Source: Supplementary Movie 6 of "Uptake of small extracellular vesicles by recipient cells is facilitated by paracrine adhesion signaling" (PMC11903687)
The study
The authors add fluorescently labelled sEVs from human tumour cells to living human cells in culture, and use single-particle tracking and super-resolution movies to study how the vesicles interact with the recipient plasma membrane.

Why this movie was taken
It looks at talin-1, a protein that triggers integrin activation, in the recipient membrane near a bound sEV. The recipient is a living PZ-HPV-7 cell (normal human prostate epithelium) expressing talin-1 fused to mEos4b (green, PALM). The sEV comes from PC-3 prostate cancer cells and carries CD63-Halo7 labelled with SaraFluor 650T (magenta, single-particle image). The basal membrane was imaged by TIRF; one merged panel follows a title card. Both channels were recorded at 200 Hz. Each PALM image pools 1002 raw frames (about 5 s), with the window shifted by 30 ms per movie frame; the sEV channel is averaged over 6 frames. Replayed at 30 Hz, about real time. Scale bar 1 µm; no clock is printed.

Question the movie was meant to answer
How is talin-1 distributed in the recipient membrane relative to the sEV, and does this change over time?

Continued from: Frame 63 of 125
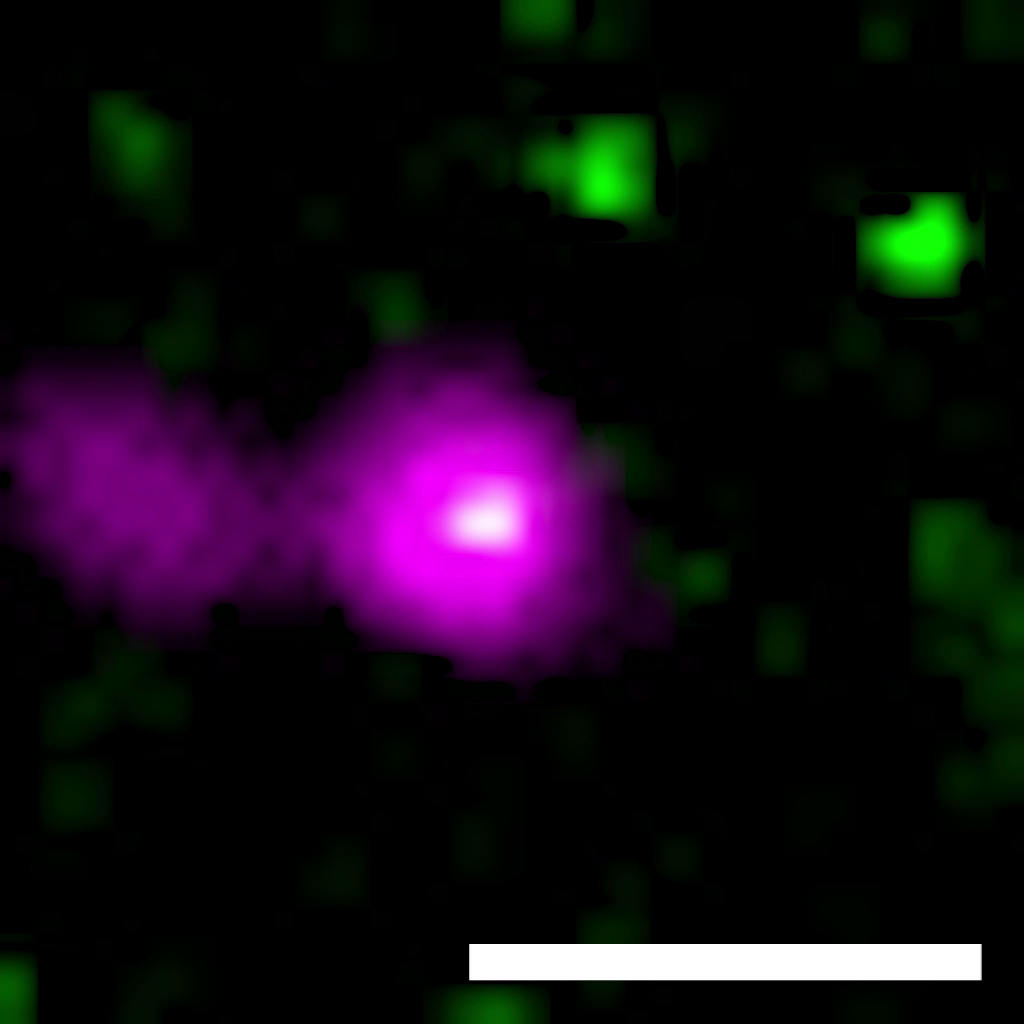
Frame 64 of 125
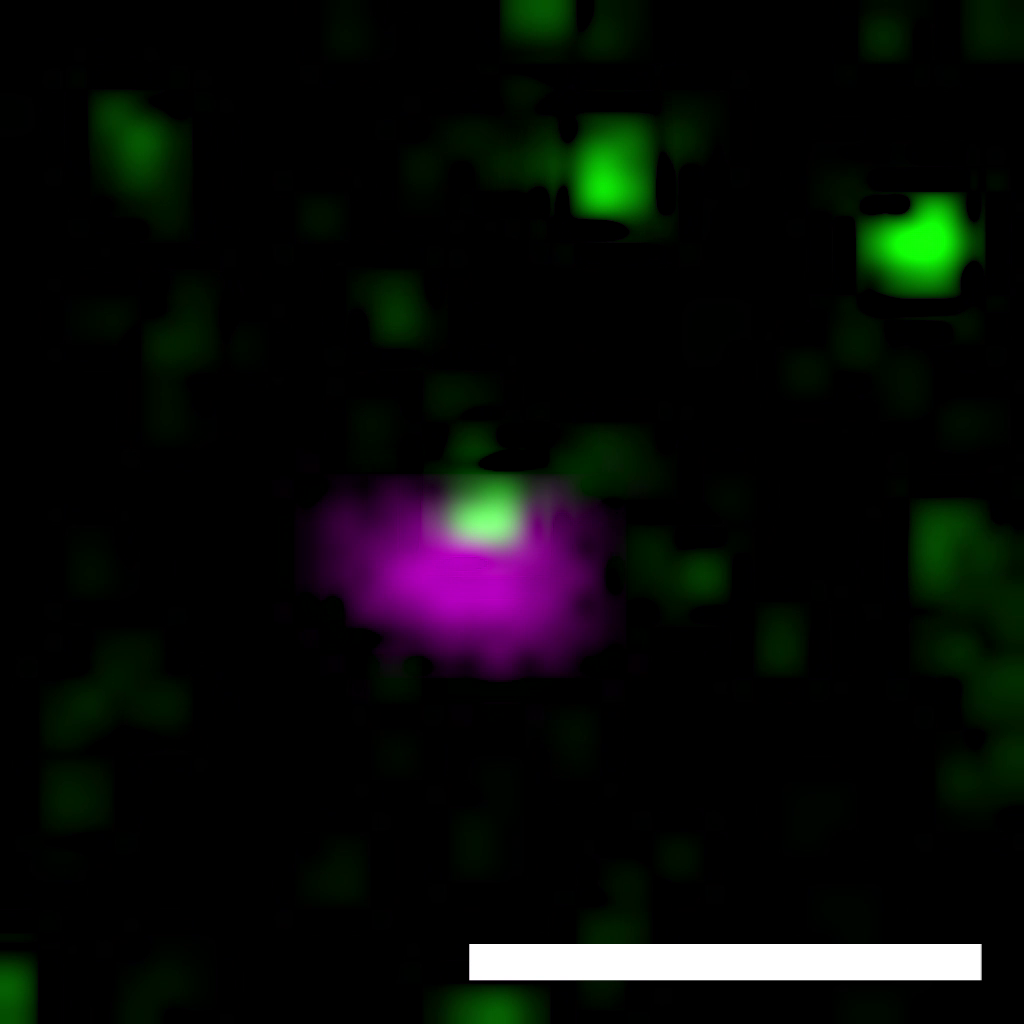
The other CD63 source does not bind: it is gone 30 ms after it appeared, so the prostate cell did not capture it there. This fits a free sEV or other labelled material passing briefly through the evanescent field, though noise is still possible. The held vesicle stays at its site, but its signal falls sharply at the same moment. Since both signals rose and fell together, some of the brightening I attributed to blinking or height change may instead have been light from the passing material.

The vesicle's apparent centre now lies about 0.1 µm from the recipient's talin-1 spot, after nearly coinciding with it. That is within the range of its earlier jitter, and a dimmer vesicle is located less precisely, so it does not show that the vesicle has left the talin site. The talin spot is unchanged, and the faint talin beside it is probably unmasked rather than recruited. The narrowing talin cluster elsewhere loses about a fifth of its displayed signal in this single step, one of its largest losses so far.

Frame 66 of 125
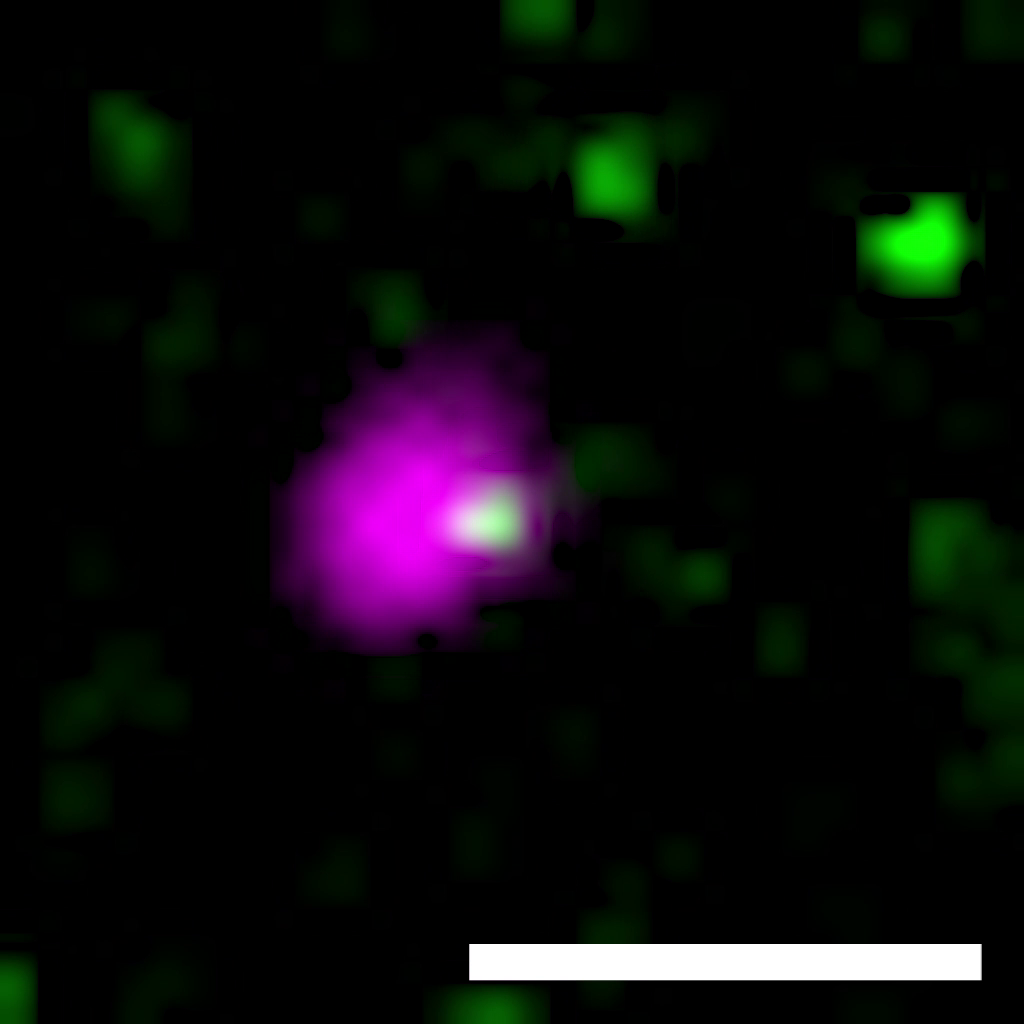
The vesicle stays near its site on the prostate cell but makes its largest sideways step of these recent frames. Its CD63 signal recovers strongly in 30 ms, with its apparent centre about 60 nm from the recipient's talin-1 spot, then shifts about 0.14 µm in the next 30 ms, ending roughly 0.16 µm away. Because the signal is still bright, poor localization alone explains this less well. The vesicle probably swung or rolled on a flexible attachment, and its stretched image fits motion within the averaging, though dyes blinking at different places on it could contribute. Whether it is drifting away needs later positions.

The recovery came with no second CD63 source in view, so passing light is not needed to explain such brightening, and blinking or height change regains support.

The talin spot does not follow the vesicle, so it marks a fixed membrane site, or just its recent localizations. The narrowing talin cluster elsewhere fades further.

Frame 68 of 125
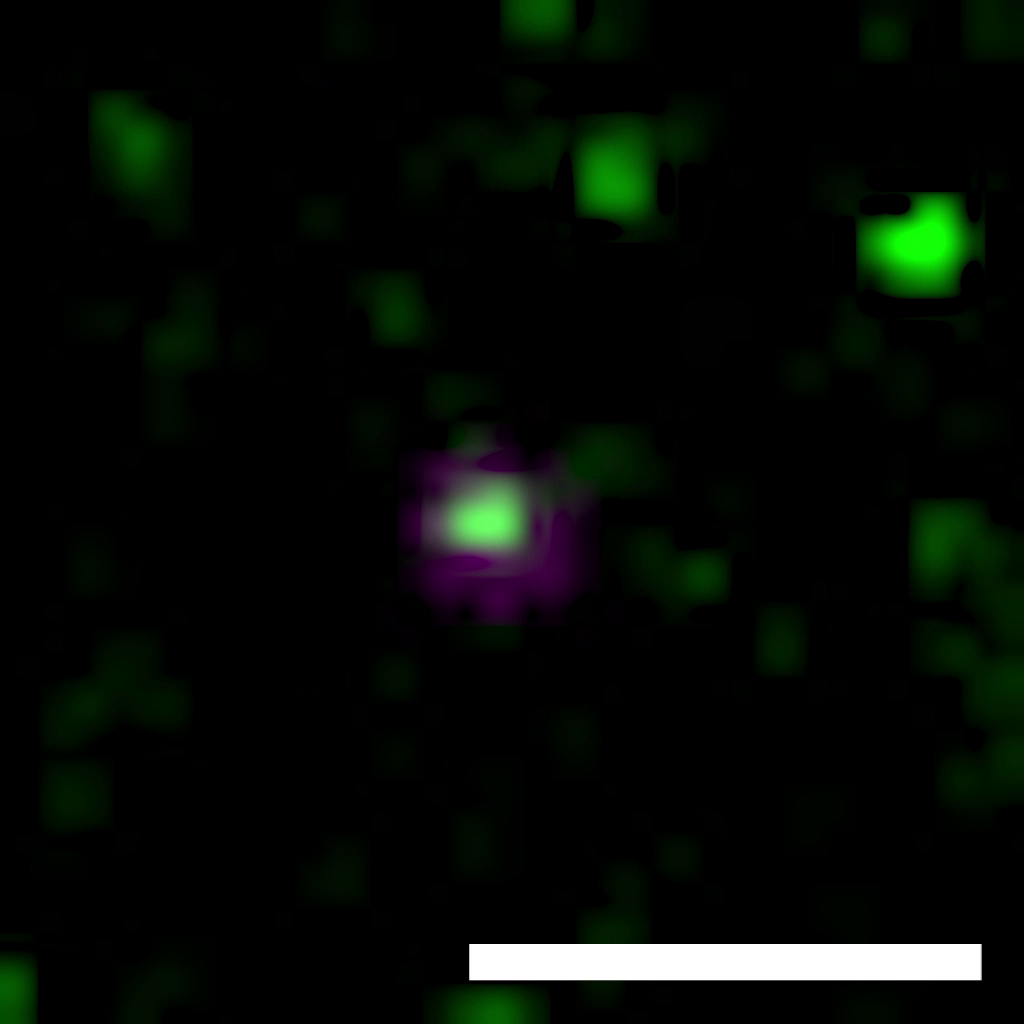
The vesicle swings back toward its site on the prostate cell, so the large sideways step I left open was an excursion, not the start of drift or release. Within 30 ms its apparent centre has moved from roughly 0.16 to 0.1 µm from the recipient's talin-1 spot, while the CD63 signal is still fairly strong. In the next 30 ms the signal falls sharply, and what remains lies within about 50 nm of talin. That last position is less certain because the vesicle is dim, but the return fits a flexible attachment anchored near this site. Alternatively, a second labelled particle passing close by briefly added light and pulled the apparent centre sideways.

The talin spot keeps its place and only looks stronger as the CD63 signal over it drops; faint talin nearby is likewise probably unmasked, not recruited. The shrinking talin cluster elsewhere weakens slightly more.

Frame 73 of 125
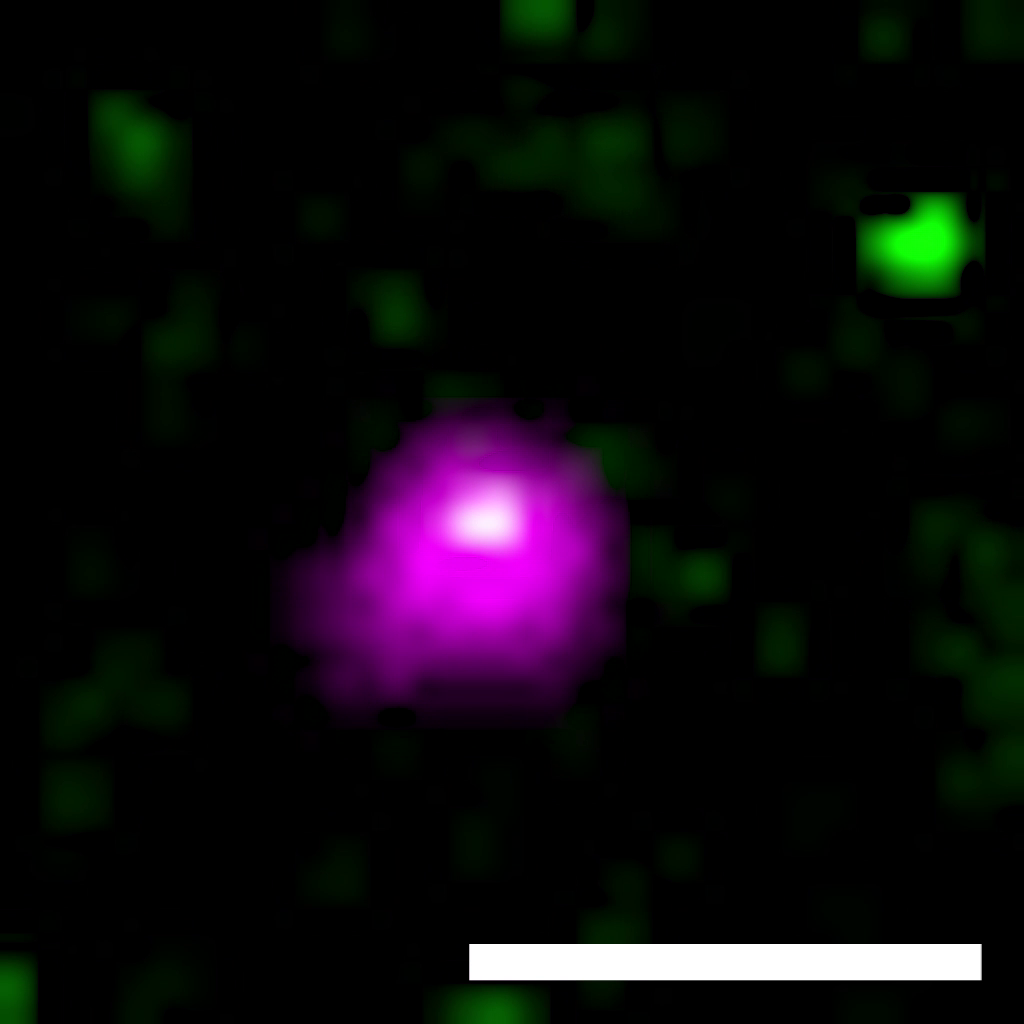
The vesicle stays at its site on the prostate cell while its CD63 signal climbs step by step over 150 ms, from one of its faintest levels back to about where it stood before the last large drop. Several dyes recovering, or the vesicle settling closer to the coverslip, could explain this. In the last step the signal also extends roughly 0.3 µm to one side, so another labelled particle may be passing and adding light. The vesicle's apparent centre stays within about 0.1 µm of the talin-1 spot, consistent with tethered jitter. The spot itself keeps its place and size, so no further talin is added there.

Elsewhere, the narrowing talin cluster shrinks to a faint patch, with its largest loss here in one 30 ms step. Its whole visible fade has taken nearly half a second. Because the display was saturated at first, that is only a lower limit on how long talin was being recorded there. One or a few talin molecules localized repeatedly could still produce it, so my suggestion of a nascent adhesion is weakened but not excluded. The spot beside the vesicle, which built up within 0.2 s, may be similarly brief.

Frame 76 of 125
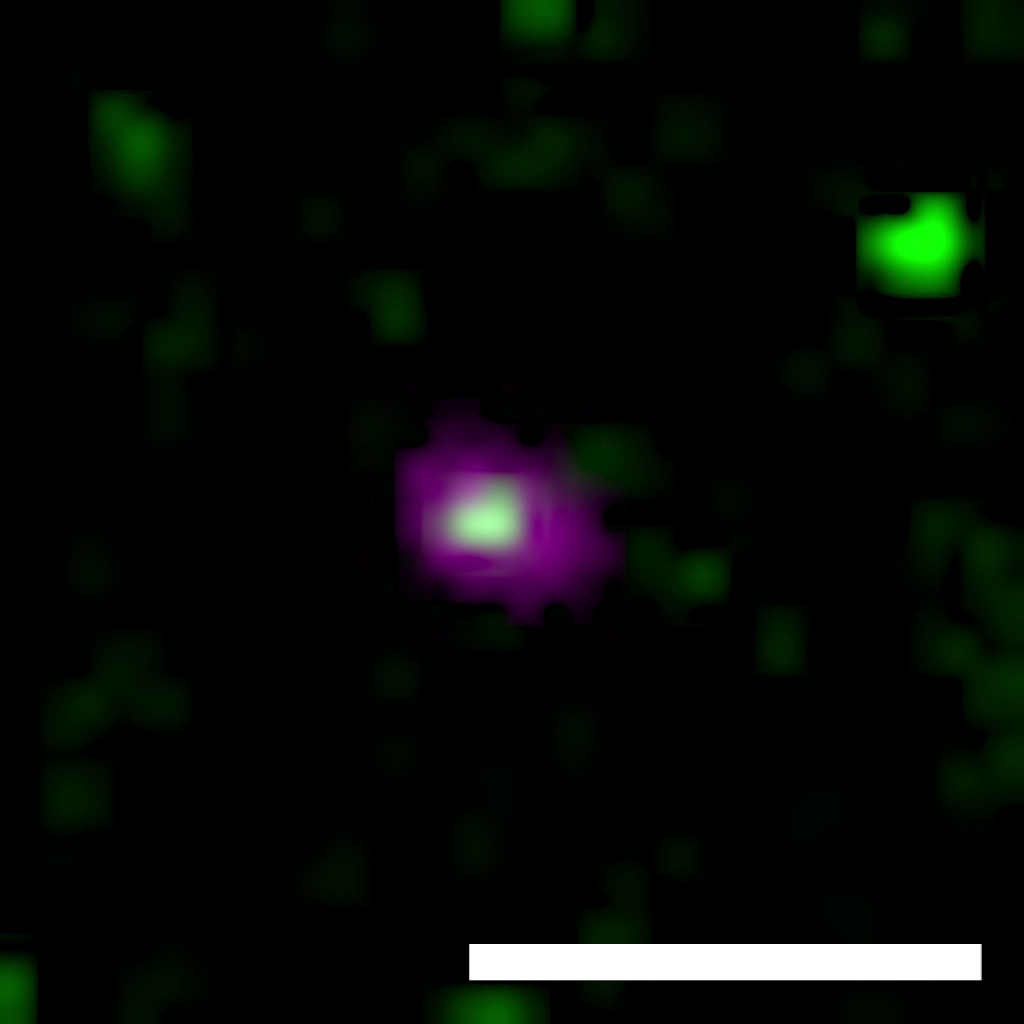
The vesicle stays at its site on the prostate cell, while its CD63 signal stays strong for 60 ms and then falls sharply in the next 30 ms. What remains is compact and within about 50 nm of the recipient's talin-1 spot, so this again looks like dye blinking or a small height change, not release.

While bright, the signal's outline extends first to one side, then to others, changing direction every 30 ms. A freely diffusing sEV would probably have left within that time, which weakens my suggestion of a single passing particle, although one briefly caught nearby is possible. The held vesicle swinging within each averaging window, plus noise in the faint edges, fits at least as well.

The talin spot keeps its place and size and is only less masked. Because each talin image pools 5 s, a steady spot cannot exclude a short talin response to such rapid CD63 changes. The remnant of the collapsed cluster fades further as older localizations leave the pool.

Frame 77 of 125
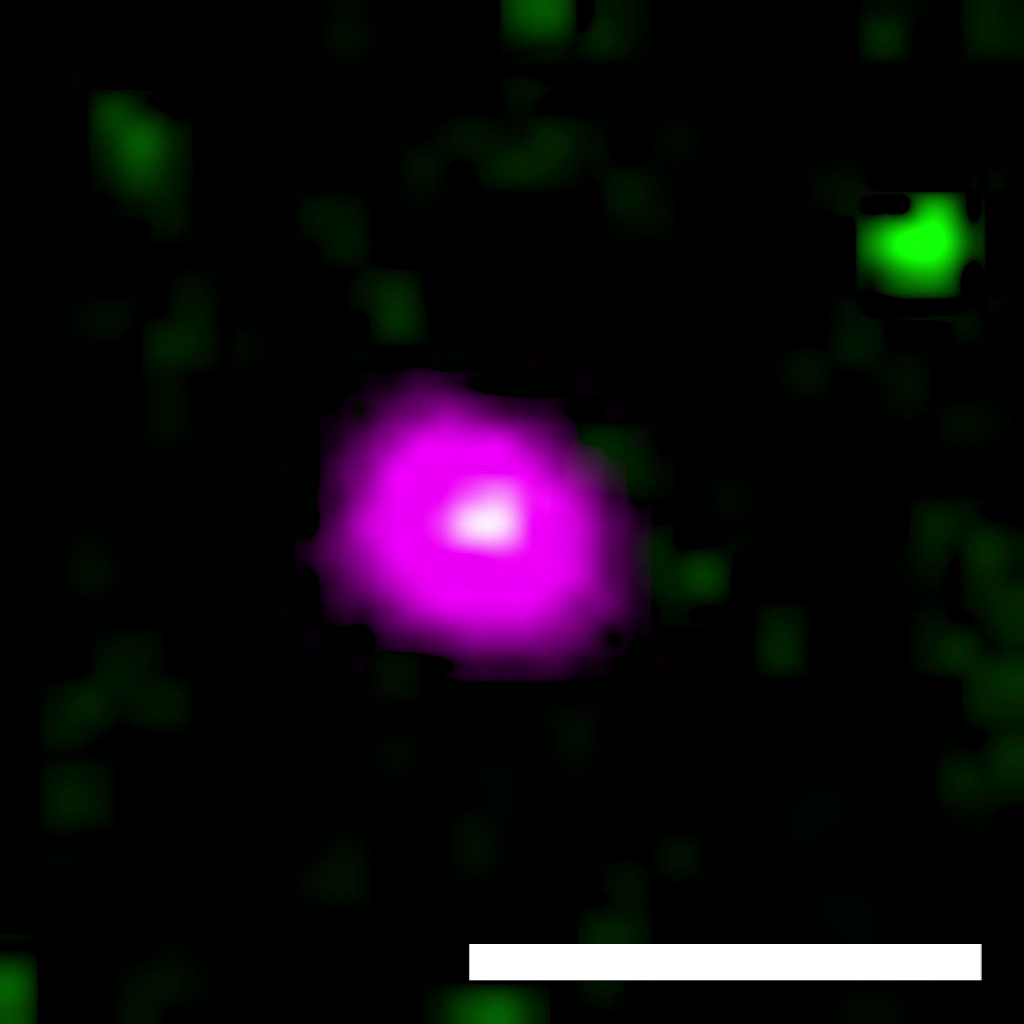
The vesicle is still held at its site on the prostate cell, as its CD63 signal rebounds within one 30 ms step from faint to among the strongest of these recent frames. The signal is now nearly round, with its apparent centre within a few tens of nanometres of the recipient's talin-1 spot. A passing second particle would have to line up almost exactly with the held one, so a change in the vesicle itself is more likely. A few dyes recovering together would do it. A height change alone would probably need a shift of around 100 nm, the usual depth scale of the evanescent field.

The talin spot keeps its place and size and looks whiter only because CD63 overlies it more strongly, so no new talin is added there. About 0.6 µm away a weak talin patch grows while another fades, the ordinary exchange of sparse localizations in the pool.

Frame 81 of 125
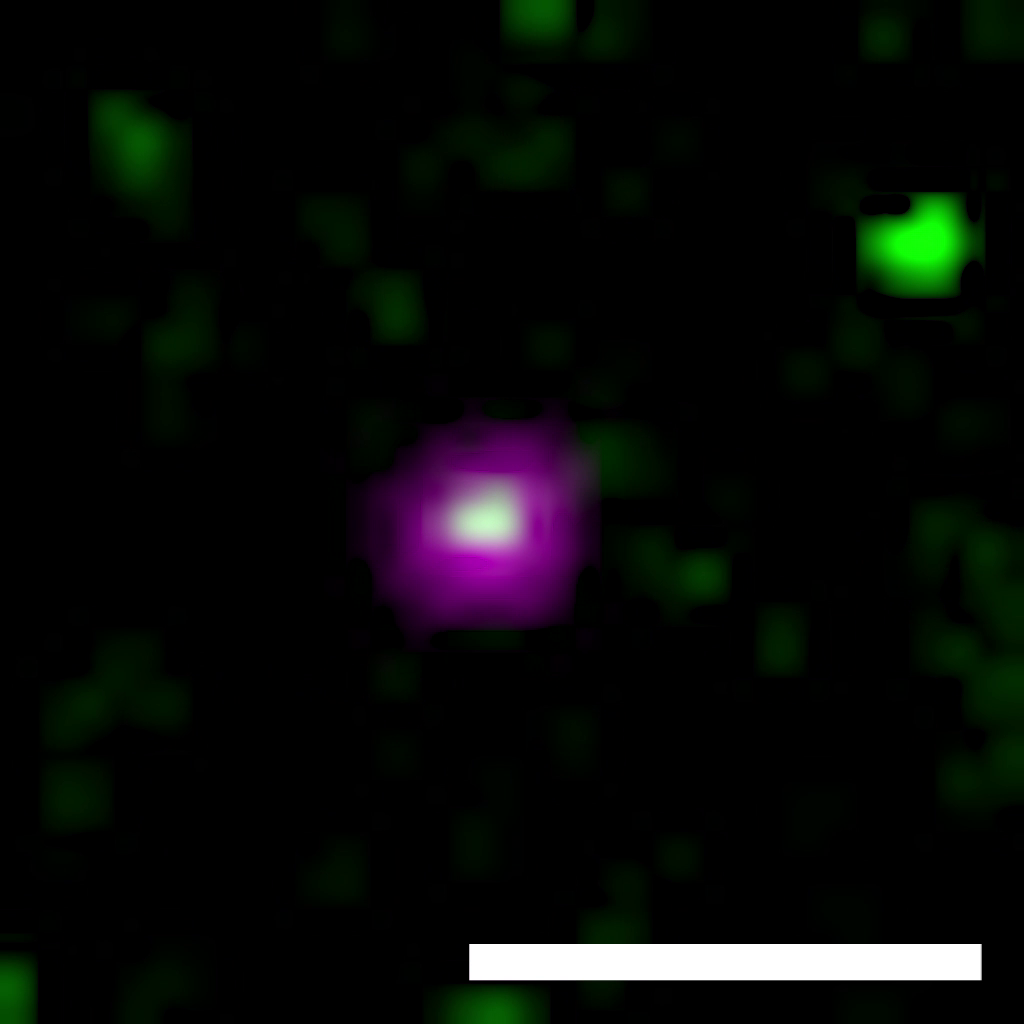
The vesicle stays at its site on the prostate cell, and a second labelled particle may pass beside it. First the held vesicle's CD63 signal shifts about 70 nm off the talin-1 spot while still strong, then it dims within 30 ms, as a faint source appears about 1 µm away. In the next 30 ms CD63 signal spreads up to about half a micrometre, partly toward that source, and 30 ms later only a compact, dim signal remains, within about 50 nm of talin. A free sEV could cover that distance in one step and smear during averaging. However, sources this faint have already come and went in many earlier frames, so the coincidence may be chance or noise.

A short tether would hardly allow so wide an excursion, so passing particles regain some of the support I withdrew when the outline kept changing direction.

The recipient's first talin spot keeps its place and size throughout, and faint talin beside the vesicle is largely unmasked.

